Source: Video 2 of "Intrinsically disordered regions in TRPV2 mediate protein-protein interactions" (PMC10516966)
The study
The authors use high-speed atomic force microscopy (HS-AFM) to study purified full-length rat TRPV2, a tetrameric ion channel made in yeast and reconstituted into soy polar lipid membranes. They ask about the flexible N- and C-terminal regions missing from cryo-EM structures.

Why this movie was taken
To follow individual channels over time, without cells or fluorescence. Membranes lie on mica in 20 mM Hepes, pH 8.0, 150 mM NaCl, and the tip scans the cytoplasmic side. Colour is height: brighter is higher. In the paper's overview images, dark background is mica and saturated white areas are probably unruptured vesicles. Left panel: single frames with a clock in seconds; right panel: 3 s time average. 1 frame/s, 0 to 225 s. Scale bar 10 nm if this is Movie 2 (20 nm for Movie 1).

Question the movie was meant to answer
What do the cytoplasmic faces of single TRPV2 channels look like in a membrane, and how do they vary over time?

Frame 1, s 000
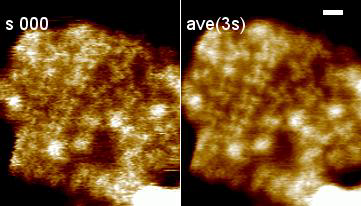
TRPV2 is a cation channel built from four subunits. Six transmembrane helices per subunit surround a shared pore, and cryo-EM of rat TRPV2 shows the ankyrin-repeat domains splayed like a pinwheel on the cytoplasmic face (PMC6794088). Parts of the N- and C-terminal ends are missing from such structures, probably because they are too mobile to average. Here purified channels sit in a soy lipid bilayer with no cell, partner proteins or added activator, so movement should come from thermal motion, lipid diffusion or a push from the tip. The experiment asks whether the cytoplasmic face keeps one shape or keeps fluctuating.

At the start, an irregular membrane patch lies on bare mica, with a probable unruptured vesicle saturating the height scale at its edge. Channels are packed tightly in the granular surface itself. In the 3 s average its grain becomes a branching pattern, and above the low area at least one clear pinwheel stands out, with four lobes around a central dip and arms spanning about 10 to 12 nm (bar 10 nm). This fits one TRPV2 tetramer, although the dip is not proof of an open pore.

Several protrusions about 10 nm across stand higher than this lattice and show no fourfold outline. They are also candidate channels, perhaps with flexible ends or other material raised on top. The low area they border is probably protein-poor membrane.

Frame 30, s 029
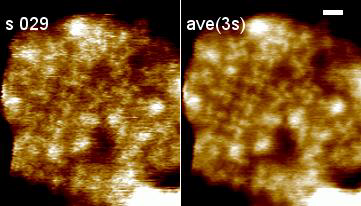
The channels stay put while the taller ones change their cytoplasmic surfaces. Across 29 s, the tall protrusions around the low area and the branching, pinwheel-bearing lattice beside them keep the same neighbours and spacing, to within about 1 nm. A freely diffusing membrane protein would cross this field in well under a second, so close packing between channels probably holds them, perhaps with contact between their far side and the mica.

The tall tops vary in apparent height and outline from frame to frame. The one nearest the left margin of the low area grows until about 25 s and then drops, while one at the upper edge of the patch stands out more from about 10 s. Flexible cytoplasmic segments could do this, but so could changing tip contact. Fourfold lobes remain visible in the averaged lattice, but none are resolved on these tall tops.

Near the upper right margin, the surface becomes lower from about 10 to 24 s and remains low. Protein or lipid has probably rearranged or left there, possibly helped by the tip; this is not evidence of gating.

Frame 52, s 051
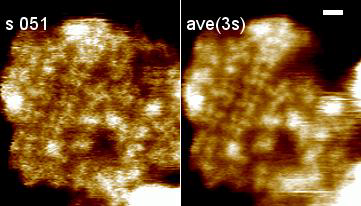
The same channel-bearing membrane holds its arrangement through the 51 s single frame, but its upper right part then seems to come off the mica. The 3 s average stamped 51 s already shows bare background there, with saturated tall material and scan streaks at the right margin, while the single frame still shows membrane. The average therefore probably includes later scans, so the loss should follow within seconds. The membrane may have peeled, folded or been pulled away by the tip or a neighbouring vesicle; this is not gating.

Before that, the candidate channels around the low area keep their neighbours. The one at its left margin stays lower and more diffuse than at 29 s, whereas the left edge of the patch rises from about 40 s and stays high. Mobile cytoplasmic segments could explain a lower top, but the edge could equally be protein clustering or membrane lifting off its support.

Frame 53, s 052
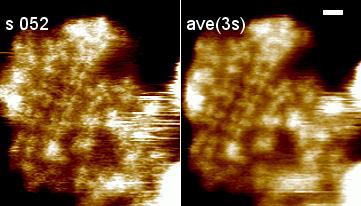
The upper right part of the membrane leaves the mica within about one frame, confirming that the 51 s average already included later scans. Bare background now cuts into the patch where granular membrane lay a second earlier. The probable vesicle at the lower right also changes: part of its former area is now low, while saturated tall material rises along the right margin. Membrane and vesicle were probably connected, so the sheet may have peeled or folded into this tall material when the vesicle shifted, perhaps pushed by the tip. Streaks across the adjoining membrane suggest loosely held material moving under the tip, so heights there say little about channel shape.

The candidate channels around the low area and farther left keep their positions. The disturbance therefore stayed local, and the remaining patch is probably still held by the mica or by protein crowding. Nothing here indicates gating.

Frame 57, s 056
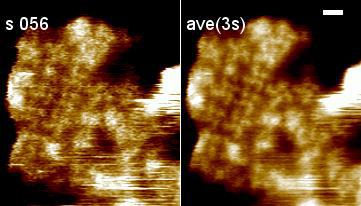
The torn membrane settles within about two seconds, while the tall, probably vesicular material beside it keeps reorganising. The gap on the upper right stays open and its border changes little, so the lipid does not flow back over the mica. The streaks beside the low area give way to granular membrane by 53 to 54 s, which suggests that loose material was being dragged over that membrane and that the membrane itself was not being lost.

The saturated body at the lower right shrinks with each scan after 52 s, to a thin strip at 55 s and less at 56 s, leaving a surface about as high as the patch. Tall material gathers meanwhile at the gap's right margin and is broad by 56 s. The vesicle may have shifted, deflated or spread; tip contact could contribute, and new streaks at 56 s show the lower region is still unsettled.

The candidate channels around the low area keep their places. The one at its left margin brightens at 55 s and fades by 56 s, no more than its usual frame-to-frame variation, so no lasting change in shape is shown.

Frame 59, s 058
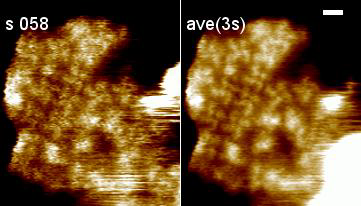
The torn membrane stays in place for these two seconds, but the vesicle beside it has probably not finished moving. In the single frames through 58 s, the lower right is still granular membrane about as high as the rest of the patch, with scan streaks. The 3 s averages stamped 57 and 58 s, however, already show a large saturated body there and a smaller tall mass at the gap's right margin. Each average appears to include the following scans, so a tall vesicle should reach the lower right within the next two or so. If it is the one that shrank away by 55 s, my suggestion that it deflated or spread becomes less likely than a shift along the membrane's edge, perhaps pushed by the tip; a different vesicle is also possible.

The candidate channels around the low area keep their spacing. The one at its left margin looks taller at 58 s, but this is within its usual flicker, so no lasting conformational change is shown.

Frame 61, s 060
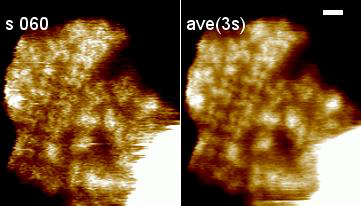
The tall, probably vesicular body appears over the lower right between the 59 and 60 s scans, as the averages foretold. At 59 s the saturated material still lies along the gap's right margin, narrower and reaching further over the patch. By 60 s it has gone from there, and a saturated body of about 740 nm² covers the lower right. This exchange within one scan suggests one loosely attached vesicle shifting along the membrane edge, possibly pushed by the tip. The body now covers over four times the area seen at 59 s, so much of it must have come from outside the scanned field or spread over the patch, and a second vesicle is possible.

Granular membrane with one compact protrusion shows again where the tall material had been. A protrusion stood at this place, beside the same neighbours, until 51 s, so the channel and its membrane probably survived beneath the overhanging body.

The candidate channels around the low area keep their places. The one at its upper right looks more elongated, but this is within its usual variation and shows no gating.

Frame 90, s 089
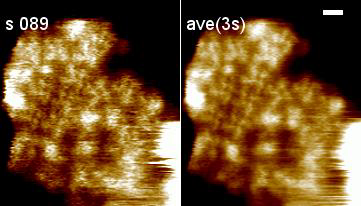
The probable vesicle swings back and forth over the lower right of the patch, and the channel-bearing membrane beneath survives. By 65 s the tall body covers more of the patch, reaching the low area. It then withdraws through streaky scans at 70 and 74 s, and from 79 s it stays mostly near the right margin. Granular membrane reappears where it lay, so it probably overhangs the patch on a loose attachment, with the tip perhaps helping to move it.

The candidate channels around the low area keep their spacing throughout, and the pinwheel above them keeps its four lobes. The upper-right candidate broadens at 70 to 84 s and is smaller at 89 s, while the left-margin one nearly fades at 84 s and returns. The protrusion uncovered at 60 s loses height at about 72 to 82 s and regains it in place. Mobile cytoplasmic segments or tip contact could explain these changes. A second low area deepens on the other side of the left-margin candidate, so protein or lipid has probably left there and that channel now stands more alone.

The torn upper lobe keeps its outline, with a low shelf, perhaps protein-free bilayer, at its right corner. Saturated height at the left edge grows, perhaps from protein clustering or lifting membrane.

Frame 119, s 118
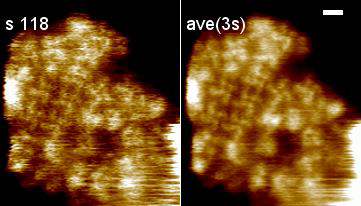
The channels stay anchored while one tall top loses much of its height. The candidate at the low area's upper right falls from about 85 to 100 s to nearly the level of its neighbours and only partly recovers around 115 s, while the one beside it at the upper left stays tall. Because this loss lasts many scans and spares its neighbour, flexible ends settling on the channel, or other material leaving it, are possible; tip contact cannot be excluded. The left-margin candidate also becomes lower and more diffuse by 118 s, in the average too, while the low area farther left partly fills in. The fourfold pinwheel above them is still visible.

The probable vesicle still reaches over the patch at 94 s, then draws back, leaving only a narrow strip at the right margin by 118 s. Compact protrusions become clearer along the patch's lower side from 99 s. They are probably channels scanned with less interference, though streaks at 118 s keep their heights uncertain.

A tall body crosses the lower left at 104 s and is gone one scan later, when the nearby corner stands higher and stays so. Loose protein or lipid may have moved there. The upper lobe's right corner stands taller around 108 to 118 s, but its shelf reaches no further, so the torn edge has not spread.

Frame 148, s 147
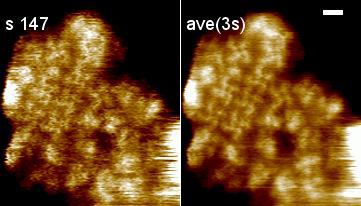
The channels keep their arrangement while the free edges of the membrane reshape. Until about 142 s the upper lobe still reaches its right corner. By 147 s its margin has drawn back by 3 to 4 nm, leaving a low remnant, and tall membrane is gathered beside it, in the average too. The edge may have folded or pulled back, perhaps nudged by the tip. The lower-left corner, raised since 105 s, lowers by 142 s and then draws inward, so that rise was not lasting.

Around the low area, the left-margin candidate becomes distinct again from about 128 s and weakens at 144 to 147 s. Its height is therefore reversible, as expected if mobile cytoplasmic segments or changing tip contact set it. The upper-left candidate loses height at about 130 s and stays lower, which leaves the pair above the low area more alike, while the fourfold pinwheel between them and the torn edge persists. The protrusion at the patch's right tip looks double at 142 s but not at 147 s, too brief to call subunit separation.

The probable vesicle stays at the right margin, widening and narrowing without sweeping across the patch again. Nothing here shows gating.

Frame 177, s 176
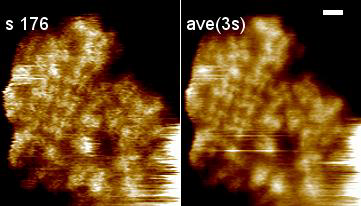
The channels keep their anchored arrangement while their tall tops change one by one. The protrusion at the right tip loses much of its height at about 150 s and stays near the level of its neighbours, broadening and looking divided at 171 s. The left-margin candidate rises again at about 165 s and is tallest at 176 s, while the upper-right one, already lowered, becomes more diffuse after 166 s. Below the low area, two protrusions gain height from about 170 s. Neighbours therefore change out of step and some states last for many scans, as independent cytoplasmic segments might allow, although local tip contact or material moving between channels could do the same. The lattice beside them is also clearer, with several fourfold pinwheels in the averages and no subunit movement evident.

The tall material at the patch's left edge is still saturated at 162 s, shrinks by 166 s and is mostly granular membrane by 171 to 176 s. Lifted membrane may have settled back onto the mica, or clustered protein or lipid may have spread. Streaks nearby at 176 s, and tall streaks along the lower side at 175 s, suggest some material is still loose.

The upper lobe's right corner does not recover, and the probable vesicle only widens and narrows at the margin. Nothing here shows gating.

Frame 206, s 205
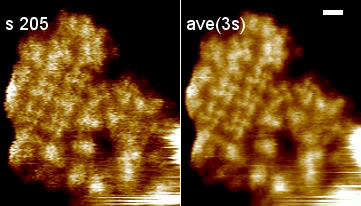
The channels keep their places while the membrane around the low area clears, so individual cytoplasmic faces stand apart better. By 205 s the left-margin candidate is a compact protrusion bordered by lower surface, and the two above the low area are distinct from about 195 s, in the averages too. Mobile protein or lipid between them has probably moved away, perhaps swept by the tip: streaks cross this row at 186 to 202 s and are gone at 205 s. In the neighbouring lattice, the averages show rows of fourfold pinwheels with central dips, about 13 to 14 nm apart, as expected for tetramers packed almost in contact.

The left-margin candidate is tall at 176 s, diffuse at 181 s, still weak at 195 to 200 s, then compact again. This fits reversible movement of flexible segments, though the streaks make tip contact equally plausible. An elongated protrusion emerges right of the low area from 195 s and persists, probably neighbouring channels now imaged with less interference from the vesicle, which draws back there but still covers the bottom margin.

The left edge is saturated again by 186 s, so the settling I described at 176 s was temporary. From about 180 s a small low patch stands apart from the receding upper lobe, probably bilayer left behind on the mica. No gating is resolved.

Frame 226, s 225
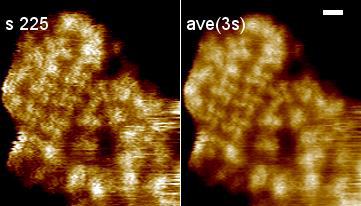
The channels hold their places to the end, and the shifting vesicle uncovers more of them. Its saturated body leaves the lower right margin by about 210 s, passes through streaky scans higher up, and is reduced to faint streaks by 225 s. A compact protrusion at the lower right recurs from 212 s, and the elongated one beside the low area separates into stacked protrusions by 225 s, in the average too. This supports neighbouring channels, although a single channel's flexible parts remain possible.

The left-margin candidate loses height again by 212 s and stays low and diffuse through 225 s, while the two below it remain tall. Mobile cytoplasmic segments could vary independently like this, as could local tip contact. The lattice pinwheels keep four lobes and a central dip through the last averages, so their core does not visibly change shape.

The small low patch beside the upper lobe stays separate and stands taller from about 206 s, which suggests a stranded scrap of bilayer, perhaps with protein in it, and not lipid spreading back over the mica. Over the whole movie, anchored tetramers and fluctuating tall tops are clear; subunit movements and gating are not shown.

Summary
TRPV2 forms tetrameric channels whose ankyrin-repeat domains splay like a pinwheel on the cytoplasmic face (PMC6794088); the missing flexible ends probably lie on that exposed side. In this patch, packed channels form the granular membrane itself. Several appear in the 3 s averages as pinwheels with four lobes around a central dip, about 10 to 12 nm across and 13 to 14 nm apart. They stay within about 1 to 2 nm of their places from 0 to 225 s, so close packing, perhaps with mica contact, probably anchors them.

Taller protrusions of similar width, with no fourfold outline, also keep their places but vary in height. The one at the low area's left margin was diffuse at 118 s, tall at 176 s, compact at 205 s and diffuse again at 225 s. Others changed more lastingly: the upper-right one fell at about 85 to 100 s, the upper-left one at about 130 s and the right-tip one at about 150 s, while two below the low area rose from about 170 s.

The surrounding membrane was less stable. Its upper right part was lost at 51 to 52 s beside a probable vesicle. A tall body covered the lower right at 60 s, later drew back and exposed more protrusions by 225 s. The upper lobe receded after about 142 s and left a small low patch standing apart by about 180 s. The left edge repeatedly rose and settled. Tip force may have driven some of these changes.

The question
The movie largely answers this. In the averages, some cytoplasmic faces are four-lobed pinwheels with a central dip, the size of one tetramer, and this form is stable: the clearest one, above the low area, is recognisable in averages from 0 to 225 s. Other channel-sized faces are taller, compact and irregular, and their height and outline vary over seconds to minutes (118, 176, 205 and 225 s). The terminal segments are not traced, the dip is not shown to be an open pore, and it is not proven that every tall protrusion is a channel. Flexible ends could explain the tall, varying tops, but tip contact and loose lipid or protein could too. Nothing demonstrates gating.

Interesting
First, tall tops change one at a time, and some hold a new height for a minute or more while the lattice beside them keeps its fourfold form. Disordered segments normally move far faster than one frame, so this suggests a slower state, such as ends collecting above the skirt, segments sticking to lipid, tilting, or bound material leaving. Confidence: high that heights change lastingly, low for the cause. Compare terminal deletions, varied tip forces and faster line scans.

Second, the low area, roughly 10 to 13 by 17 to 19 nm, room for one or two channels, stays open beside the same neighbours except when the vesicle covers it, and a second one deepens beside the left-margin candidate by about 85 s. Packed channels may fence in lipid there, or each may be a membrane defect. Confidence: high for persistence, low for cause. Measure depth against mica and protein-free bilayer, and vary protein density.

Third, the torn edge does not heal: bare mica stays open after 52 s and the upper lobe later retreats, although the left edge rises and settles reversibly. Packed protein may leave too little free lipid to flow back. Confidence: high for the lasting gap, low on mechanism. Compare scan forces, imaging pauses and protein-free patches with and without attached vesicles.

